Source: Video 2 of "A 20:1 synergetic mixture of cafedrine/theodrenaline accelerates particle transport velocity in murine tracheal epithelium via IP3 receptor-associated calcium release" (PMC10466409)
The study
The authors remove the trachea from male C57BL6J mice, cut it open lengthwise and pin it in buffer at 30°C. They measure how fast small beads travel along the ciliated lining, as a stand-in for mucociliary clearance, and test two drugs used together against low blood pressure, with inhibitors.

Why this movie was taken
It is a raw recording after adding 0.47 µM of the 20:1 cafedrine/theodrenaline mixture; Supplementary Video 1 is the resting recording to compare it with. Single view, bright-field, 20x water-immersion lens, no fluorescent marker. The added particles are polymer Dynabeads (2.8–4.5 µm), which look dark in raw images; the background is the tracheal epithelium. The paper's sequences are 200 images, one about every 83.6 ms, over 16.7 s. The clock is at top left; it reads 7.337 s in the first frame and 16.709 s in the last, and the file may replay part of the sequence. No scale bar; time since drug addition not stated.

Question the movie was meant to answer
How do the beads move over the epithelium with the drug mixture present, in what direction and how fast?

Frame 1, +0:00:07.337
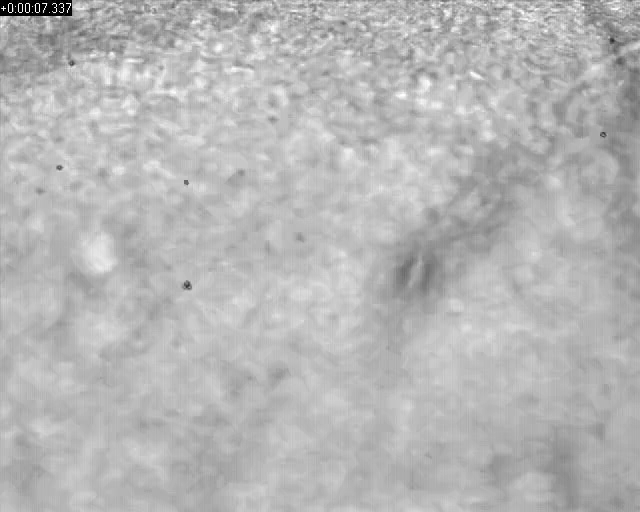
The lining of an opened mouse trachea is filmed here face-on, under buffer, with the drug mixture already present. Multiciliated cells share this epithelium with secretory cells, and each carries a tuft of motile cilia driven by ATP-powered dynein. In a healthy trachea, planar polarity aligns the power strokes across neighbouring cells, so that their summed beating pushes fluid and mucus toward the larynx.

Theodrenaline and cafedrine are noradrenaline and norephedrine, each linked to theophylline. They could therefore speed ciliary beating through adrenergic receptors, with cAMP or calcium as messengers, and perhaps through phosphodiesterase inhibition by the theophylline part. Bead speed reads out the resulting transport, not beat frequency itself.

At this moment the surface carries only a sparse load of tracer: a few sharp single beads, and one compact group that looks like about three beads stuck together. Fainter, blurred spots are probably beads at other heights, where flow may differ from that next to the cilia. The epithelium is in uneven focus, finely grained along one edge and soft elsewhere, probably because the tissue is not flat, and individual cilia are not resolved. One still frame cannot show whether the cilia are driving flow; the next bead positions will give direction and speed.

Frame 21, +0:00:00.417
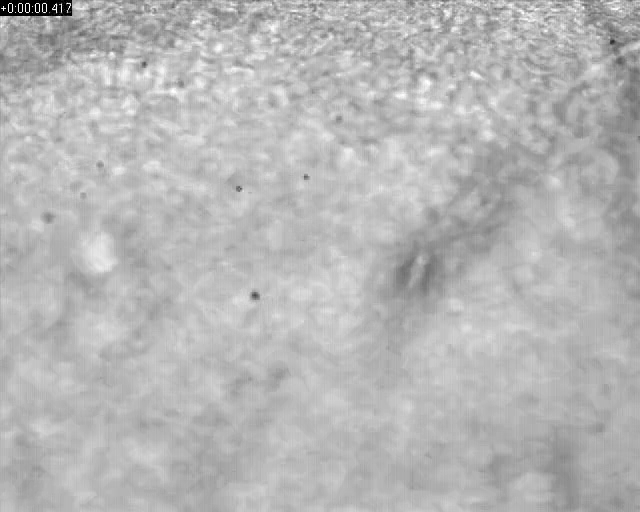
Fluid over the ciliated epithelium is moving in one steady direction. Nearly all free beads travel toward the shaded fold while the tissue stays put, so stage drift or random diffusion cannot explain it. Such agreement fits planar-polarised cilia, and the authors call the same direction at rest oral, so the larynx lies downstream. The earlier clock of 7.337 s was probably a stray stamp, because bead positions run on smoothly into 0.083 s; the interval is then about 0.4 s.

Most beads cover roughly 6 to 15 diameters; the typical bead runs at about 27 diameters per second, or 75 to 120 µm/s. In the resting recording of this same field the typical bead makes about 9. Compared place by place, transport here is about 2.7 times faster, and its path is turned by about 9°. Faster beating alone should not turn the flow, so a bath current left from adding drug and beads may contribute.

Neighbours differ about twofold in speed, probably through height or local beating. The bead triplet turns as it travels, as expected in shear, and beads drift in and out of focus. One bead beyond the fold stays fixed, probably stuck to mucus or tissue.

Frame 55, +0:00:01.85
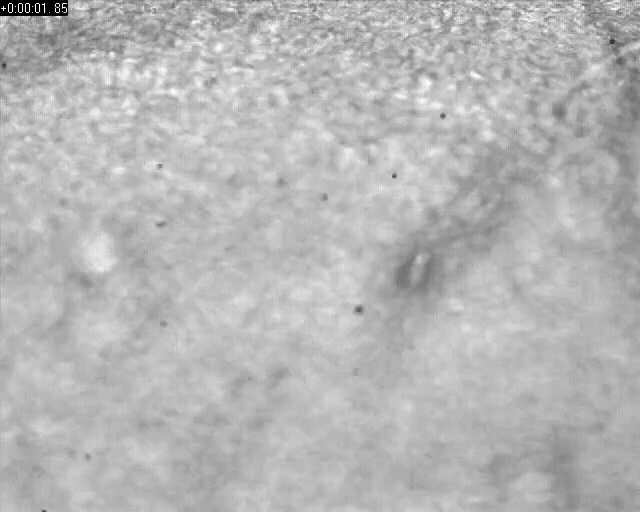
The cilia keep the fluid moving steadily in the same direction. The tracked beads advance by near-equal steps, with no visible pause or reversal. Mouse tracheal cilia typically beat at around 10 Hz or faster, too fast to follow at 83 ms per image, so this smooth transport is probably the average of many strokes. The clock appears to omit a leading zero, making this 1.085 s and the interval about 0.67 s. Beads cover roughly 10 to 18 diameters, or about 40 to 120 µm/s given the bead-size range.

Two neighbouring upstream beads still differ nearly twofold in speed, which fits separate heights in a sheared layer, though local beating could contribute. One bead sharpens while another blurs as they travel, supporting vertical movement. Paths differ by several degrees, so local flow is not perfectly parallel, perhaps because of surface relief or uneven ciliary alignment. New beads enter from upstream, while the bead beyond the fold remains stuck.

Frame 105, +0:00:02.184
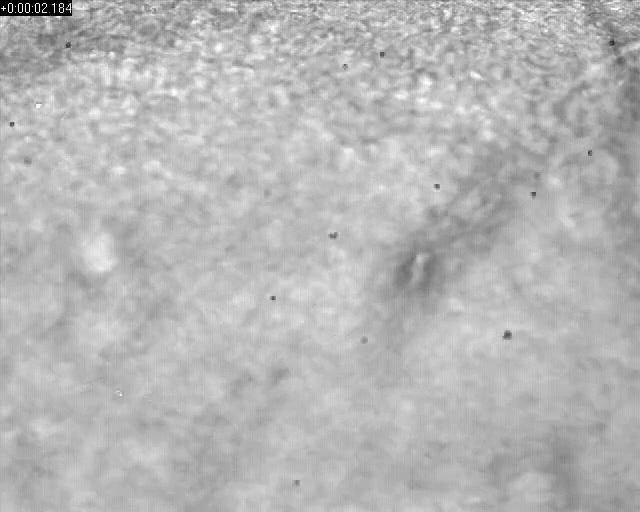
Ciliary transport continues without pause for another 1.1 s, and the fold does not interrupt it: the compact bead group and two single beads pass the shaded region in near-even steps. The flow probably bridges the fold because cilia on both sides drive one continuous layer of fluid.

Speed varies more than I suggested earlier, about threefold across the field. A bead near the finely grained edge covers only about 12 bead diameters, while one far from that edge covers over 35, or very roughly 30 to 150 µm/s overall. Direction varies too: beads near that edge veer toward it, while most others head slightly the opposite way, so the streamlines fan out. This could reflect patchy ciliation, uneven ciliary alignment, tissue relief or bead height; without resolved cilia these cannot be separated. One bead sharpens yet keeps its pace, so modest height changes need not alter speed. The stuck bead stays put, ruling out stage drift.

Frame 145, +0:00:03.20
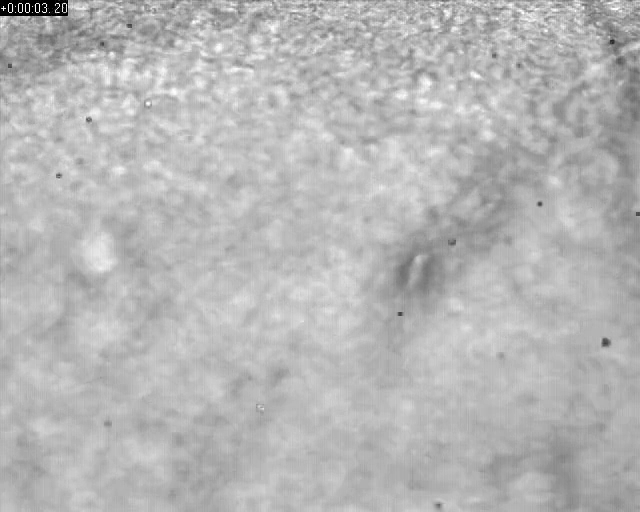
Transport over the ciliated epithelium stays one-way but is slightly slower than at the start. Reading the clock as 3.020 s, beads cover roughly 9 to 25 diameters in 0.84 s, or about 30 to 135 µm/s. The typical bead makes about 23 diameters per second, against about 27 in the first second. Nothing pauses or reverses. Such a small drop could come from weaker beating, a fading bath current or beads at other heights.

Speed does not depend simply on closeness to the finely grained edge, as my last note might suggest: two beads beside it move about as fast as those far away, whereas several upstream beads are slow. In that slow group, one bead in a different focus outruns its neighbours by up to about twofold, which favours height within a sheared fluid layer. Local beating may still contribute.

A small bead cluster crosses the fold without slowing, supporting continuous flow across it. A larger, dark aggregate lags a nearby blurred bead, perhaps because it rides at a different height or drags mucus.

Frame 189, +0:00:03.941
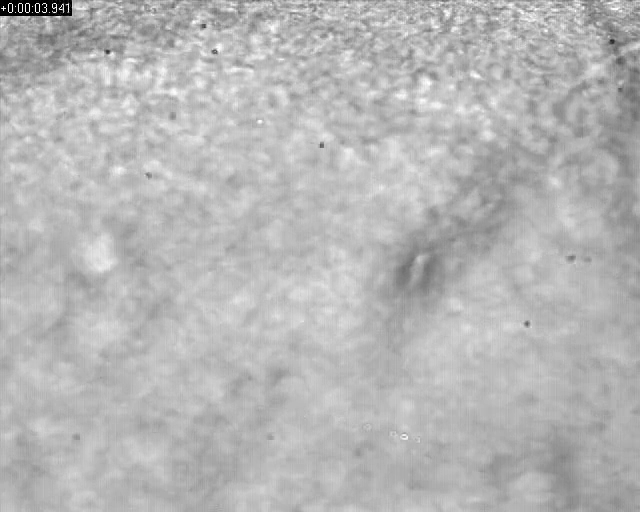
One-way transport goes on, still easing. Reading the interval as about 0.92 s, from 3.020 s, most well-tracked beads cover roughly 8 to 26 diameters, or very roughly 25 to 125 µm/s, in near-even steps. The typical bead makes about 20 diameters per second, less than the 23 of the last interval, although with different beads in view this alone does not show weaker ciliary drive.

Layering of the flow is clearer now. Past the fold, the compact bead group closes most of its gap on a fainter, blurred bead ahead, moving about 1.5 times as fast along nearly the same path. Because both cross nearly the same cells, local beating alone explains this poorly; different heights in sheared fluid fit better. Blur alone does not show which bead is higher.

The group also nearly keeps pace with a nearby single bead, so clumping need not slow transport, which weakens my drag idea for the larger aggregate. The fastest beads remain far from the finely grained edge, and paths still fan out, while the stuck bead stays put.

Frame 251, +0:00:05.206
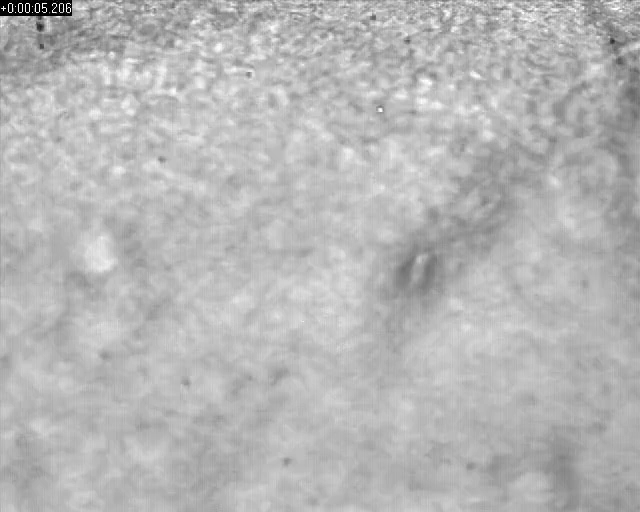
Beads move one way across the field, with no pause or reversal. Over 1.27 s, beads tracked throughout cover roughly 20 to 37 diameters, or about 45 to 130 µm/s. The typical pace, about 22 diameters per second, is close to the last interval but below that of the first second, so transport has lost some speed since the start.

The flow beside the finely grained edge is less straight than I described. Two beads there first drift away from the edge, then curve back toward it, so "veering toward the edge" was only part of their path. A third, following upstream, begins a similar drift later, so the bend probably belongs to the place, perhaps through tissue relief or locally misaligned beating, rather than to a field-wide change in time. One of the pair travels nearly as fast as the beads farthest away.

A bright, mid-field bead slows partway while a neighbour upstream holds its pace, so this is local; a height change or weaker beating could explain it. A dark aggregate enters slowly along the edge. The bead beyond the fold remains stuck.

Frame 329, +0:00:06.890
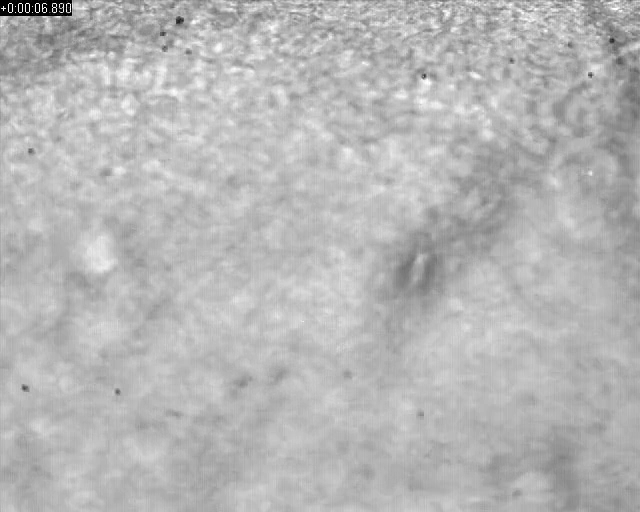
One-way transport continues for another 1.68 s but is easing. Free beads and the dark aggregate cover very roughly 20 to 40 single-bead diameters, or 35 to 110 µm/s. Far from the grained edge, where paths are nearly straight, several beads each lose about 15 to 20% of their speed as they travel. Weaker beating, a fading bath current or changing bead height could explain this; the beads alone cannot say which.

The bend beside that edge now looks fixed in place. Two beads arriving in turn drift away from the edge and then swing back at about the same site, which favours tissue relief or locally misaligned beating. The second bead sharpens and speeds up somewhat, probably by entering a faster layer.

I should qualify my claim that beads cross the fold without slowing. The bright bead loses about 40% of its speed near the fold's end by the grained edge, then partly recovers. Another bead there seems to drop to about half speed near the stuck bead. Uneven relief, sparse ciliation or a height change could explain this. The aggregate and nearby small beads also lag, so clumping alone need not be responsible.

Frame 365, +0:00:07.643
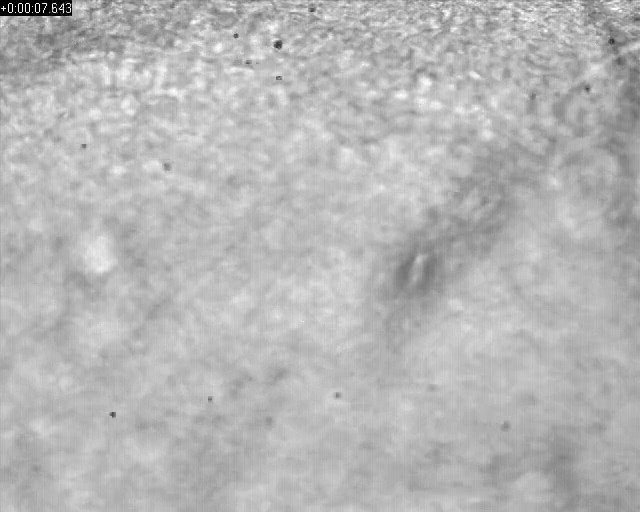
Transport stays one-way for another 0.75 s. Free beads cover roughly 9 to 20 diameters, or 35 to 115 µm/s, typically about 19 per second, again a little less than before.

The dark aggregate now outruns the three small beads around it, leaving the one just behind it farther back. It therefore no longer fits my description of lagging: clumping does not set its speed, and it has probably entered a faster layer or a better-driven patch. It runs along the grained edge and then veers away, as its neighbours also begin to do. This is the path earlier beads took, so the bend again looks tied to the tissue.

Three beads in file approaching the fold's end move progressively slower downstream, the leader at about half the last one's speed. The middle one also slows slightly, which supports weaker local transport there, from relief or sparse ciliation, though bead height still matters. Far from the edge, beads differ little from one another, but several slow by about 10% together, so the easing is not confined to the fold's end.

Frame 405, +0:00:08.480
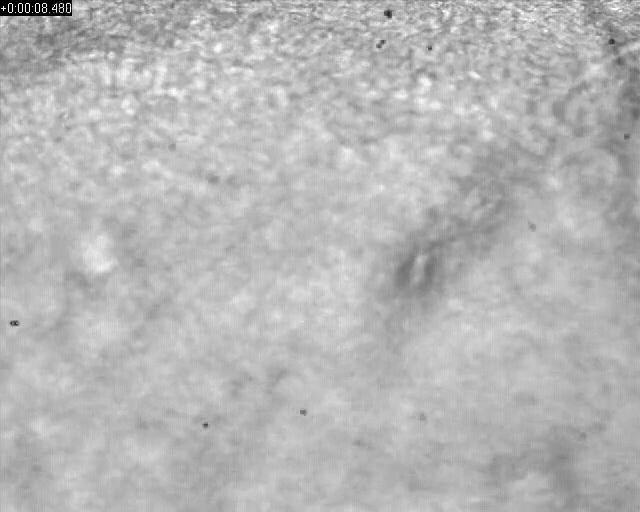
Transport stays one-way for another 0.84 s. Free beads cover roughly 8 to 27 diameters, or very roughly 25 to 145 µm/s, but the typical pace is down to about 17 per second. Far from the grained edge, beads keep nearly equal paces, yet all of them slow, by about 5 to 20%, so the loss is shared across straight-flowing parts of the field. A touching bead pair enters from upstream.

The aggregate's lead was temporary: all three small beads now outpace it, although it also accelerates partway. The one that was level with it becomes the fastest bead in view. All four swing back toward the edge in the same stretch, strengthening the case for a tissue-bound bend. Two drift together until their images overlap, then travel side by side, perhaps sharing a streamline or adhering.

Near the fold's end, a bead slows to about half its initial speed, approaching that of the one ahead. Successive slowing there favours weaker local transport, from relief or sparse ciliation. Upstream, a blurring bead moves only half as fast as its follower, which again fits sheared layers.

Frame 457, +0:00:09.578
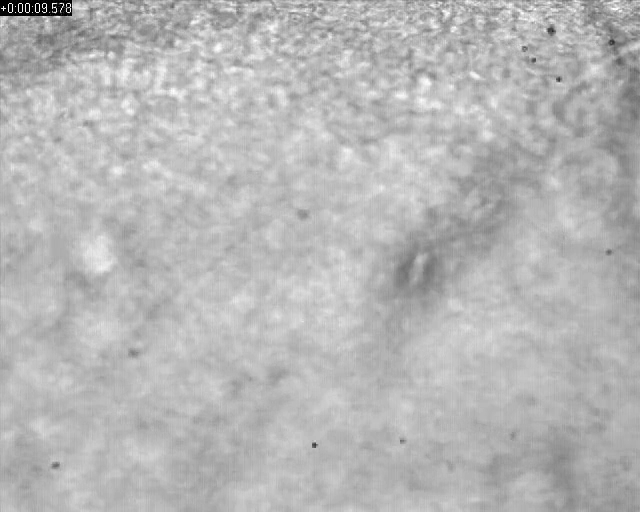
One-way transport continues while slowing across the field, and delivery weakens further near the fold's end. Over 1.10 s, beads cover roughly 11 to 29 diameters, typically about 16 per second. The aggregate and its three small companions first run quickly along the grained edge, then all slow to about half speed as they near the stuck bead, veering away from the edge. Four particles of different sizes slowing in the same stretch favours a property of the tissue, such as relief, sparse ciliation or adherent mucus, over chance height changes. Beads far from the edge also slow, most by about 15 to 20%, so a shared fall adds to the local one but is too small to explain it.

The two overlapping small beads separate, so they had not adhered as I suggested. Upstream, the new bead pair goes from lying along the flow to looking like one spot, either by tumbling end-on in vertical shear or because it blurs. It does not join the general slowing, perhaps because it rides at another height.

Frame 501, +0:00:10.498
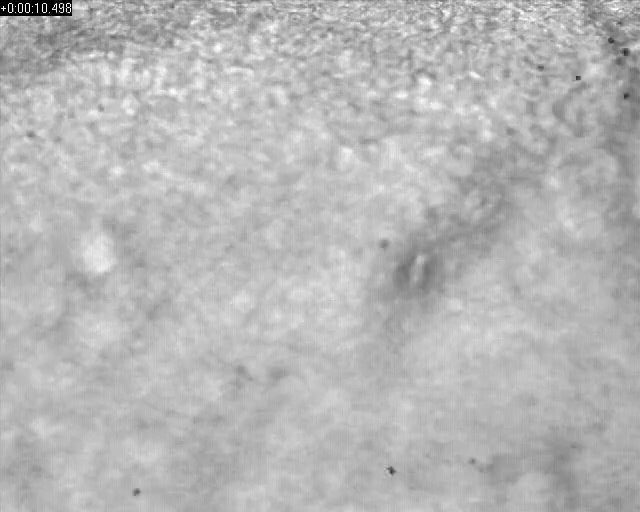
One-way transport continues for another 0.92 s at a reduced pace, and delivery stays patchy near the stuck bead. Free beads far from the edge cover roughly 10 to 18 diameters, or about 30 to 85 µm/s; across the field the typical pace is about 12 diameters per second, less than half that of the first second. A blurred upstream bead is the fastest of those far from the edge, and its path flattens as it picks up slightly.

The four particles beside the fold no longer behave alike. The aggregate slides past the stuck bead without being caught, and the leading small bead keeps a similar pace. The next bead slows to about half the leader's speed over nearly the same cells, and the last one creeps only about five diameters, partly away from the edge. Tissue alone therefore explains the slowing less well than I suggested. These two have probably moved into slower fluid or met mucus, although very local differences in beating remain possible; which way they moved in height cannot be seen. The aggregate's passage argues against a broad mucus trap around the stuck bead.

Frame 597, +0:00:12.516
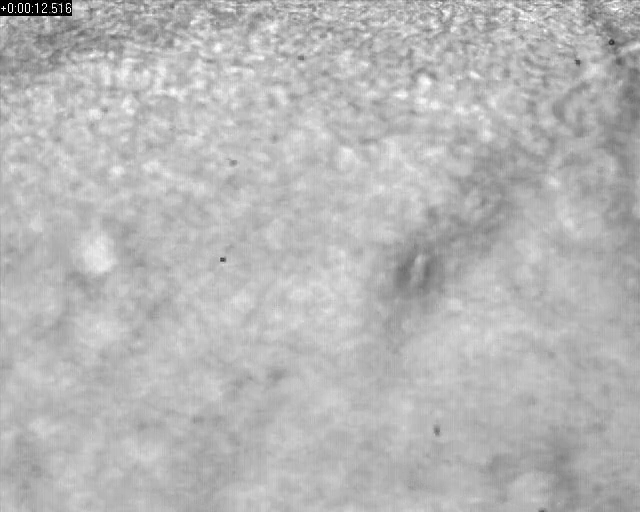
Beads still travel one way across the field, at about half the pace of the opening seconds. Over 2.02 s the typical bead makes about 13 diameters per second. Far from the grained edge, several go on slowing as they travel, the fastest from about 18 to 13 diameters per second and another from 14 to 12. Since several beads lose speed together, chance sampling of slow ones explains this poorly; falling drive, a dying bath current or a shared change in height remain possible.

Near the stuck bead, the follower that had slowed picks up by about 40% and leaves the field. This weakens my suggestion that it met mucus; it probably crossed slower fluid or a poorly driven patch. What seems to be the last of that file creeps on at about 3 diameters per second, shifting toward the edge and then downstream. Meanwhile a blurred bead passes the fold several times faster along a neighbouring path.

Upstream by the edge, another bead moves at about 7 diameters per second. Against the trend, the mid-field bead sharpens as it gains about 40% in speed, consistent with a change of height in sheared flow.

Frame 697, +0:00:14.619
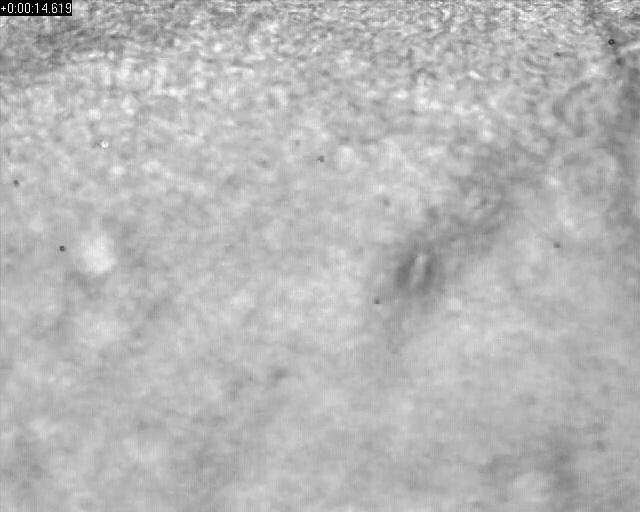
One-way transport keeps going, and flow across the mid-field is now strikingly uniform. Two beads between the grained edge and the fold, and a third far from that edge, each move at about 13 to 14 diameters per second, very roughly 35 to 60 µm/s. This matches the last interval, so the slowing has paused. Compared place by place, beads now move only about 1.3 times as fast as in the resting recording of this field, so little of the early excess is left.

One of these beads sharpens and blurs again without changing pace, so focus is a poor guide to speed here. A bead behind them quickens by about 20% as it comes into focus, while newcomers upstream move at only 9 to 10 diameters per second. Drive may therefore be weaker upstream, though bead height could also explain this. One newcomer bends toward the grained edge while another bends away, so streamlines still fan out.

The creeping bead past the fold picks up to about 5 diameters per second and slips away from the edge, which suggests slow fluid rather than firm capture by mucus.

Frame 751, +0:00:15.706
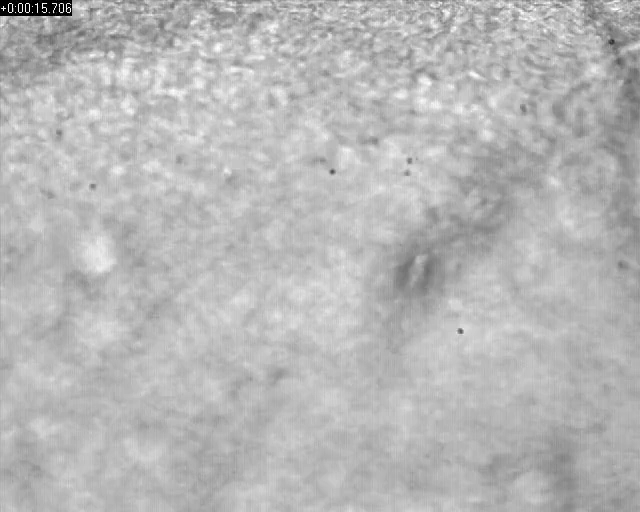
The ciliated epithelium keeps one-way transport going for another 1.09 s, with no pause or reversal. Well-tracked beads across the mid-field and far from the grained edge move at about 11 to 14 diameters per second, very roughly 30 to 65 µm/s, in near-even steps. This is close to the last interval, so net ciliary drive has not visibly changed.

The upstream cells may not beat as weakly as I suggested: one newcomer now moves at about 12 diameters per second, while a blurred neighbour nearer the edge manages only about 6 to 9 and veers toward it. Such contrast over a short distance fits bead height or local beating better than a generally weaker upstream region.

A blurred particle beside the edge is faster, at about 16 diameters per second, and curves away as it nears the fold's end, again following the tissue-bound bend. In mid-field, two beads appear from one blurred spot and drift about two diameters apart sideways while advancing together, so they are probably not stuck together.

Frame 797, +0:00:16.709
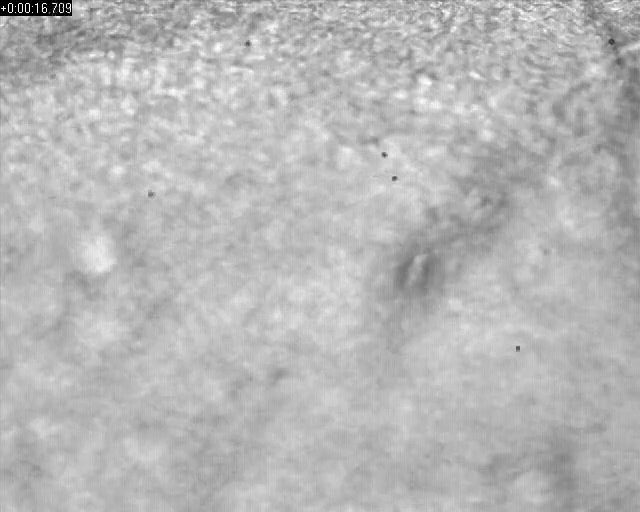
Transport stays one-way to the end of the recording but is now slow. Three well-tracked beads, upstream, mid-field and far from the grained edge, each advance about 10 to 12 diameters per second, very roughly 30 to 55 µm/s, in near-even steps. The typical bead makes about 11, less than half the pace of the first second, and only about 1.4 times the resting pace at the same places. Most of the early excess over rest has therefore gone within 17 s, which sits poorly with a settled rise in ciliary drive, although weaker beating cannot be excluded.

The two mid-field beads that appeared from one spot keep pace while their sideways gap widens from about two to nearly five diameters. This confirms that they are separate and shows local streamlines fanning out. One sharpens without changing speed. Two beads ahead of them stay close together and blur away at the fold, probably changing height.

Beside the grained edge, a newcomer moves about 1.5 times faster and bends away from the edge, so the slow transport seen elsewhere along it is patchy. The stuck bead never moves, confirming that the tissue is still.

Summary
Multiciliated cells in the opened trachea beat their cilia with dynein, and planar polarity, known from other work, aligns their strokes so that fluid moves one way. Individual cilia are not resolved here; the beads report the flow, including any current in the bath.

From 0.083 to 16.709 s, free beads travel toward the shaded fold and beyond it without a field-wide pause or reversal, while a stuck bead and the tissue stay still. The main change is a gradual, field-wide slowing. The typical bead makes about 27 diameters per second in the first second, 20 near 6 s, 12 to 14 from about 10 to 15.7 s, and 11 in the last second. Many single beads slow as they travel, so this is not only a change in which beads are sampled.

Transport is uneven beside the grained edge, where successive beads follow the same bend (5.2 to 8.5 s). Several particles slow further near the fold's end (8.5 to 10.5 s), one to a creep. Bead height and local beating probably both contribute.

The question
With the drug mixture present, beads move in one shared direction, along streamlines that fan out and bend locally. The authors call motion in the same direction at rest oral. Typical speed falls from very roughly 75 to 120 µm/s to about 30 to 50 µm/s, assuming 2.8 to 4.5 µm beads, because there is no scale bar.

The resting recording shows the same field, where the typical bead makes about 9 diameters per second. Compared place by place, transport with the drug is about 2.7 times faster at the start and about 1.4 times at the end. The authors read this as acceleration by the mixture, and the speeds agree. The movie alone cannot show the cause: the excess fades within seconds, and beat frequency is not measured. Doubled transport with doubled beating is plausible, because serotonin does this in mouse trachea (PMC2654158).

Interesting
1. The early excess over rest is nearly the same in size and direction across the field, turns the flow by about 10°, and mostly fades within 17 s. Faster beating along the same streamlines should scale local speeds without turning them. A decaying bath current from adding drug and beads is therefore a likely contributor; a fading ciliary response or beads changing height remain possible. I am confident of the slowing and moderately confident of a bath current. A vehicle addition timed the same way, a later recording, and ciliary beat imaging would test it.

2. Beads arriving in turn bend near the same site beside the grained edge, and a similar bend appears in the resting recording. This suggests tissue relief or locally misaligned cilia. I am fairly confident that the bend belongs to the tissue. Staining the field for cilia and basal-body orientation, with a surface height map, would test it.

3. Beads on nearly the same path differ in speed, by about 1.5-fold at 3.941 s, and some slow greatly near the stuck bead (10.5 to 12.5 s). Sheared layers are likely. In cilia-driven flow over human nasal cells the beads nearest the cilia are fastest (PMC5510807), so a bead sinking toward the cilia should speed up unless a bath current carries the fluid above. Three-dimensional bead tracking with labelled mucus and cilia would separate these.

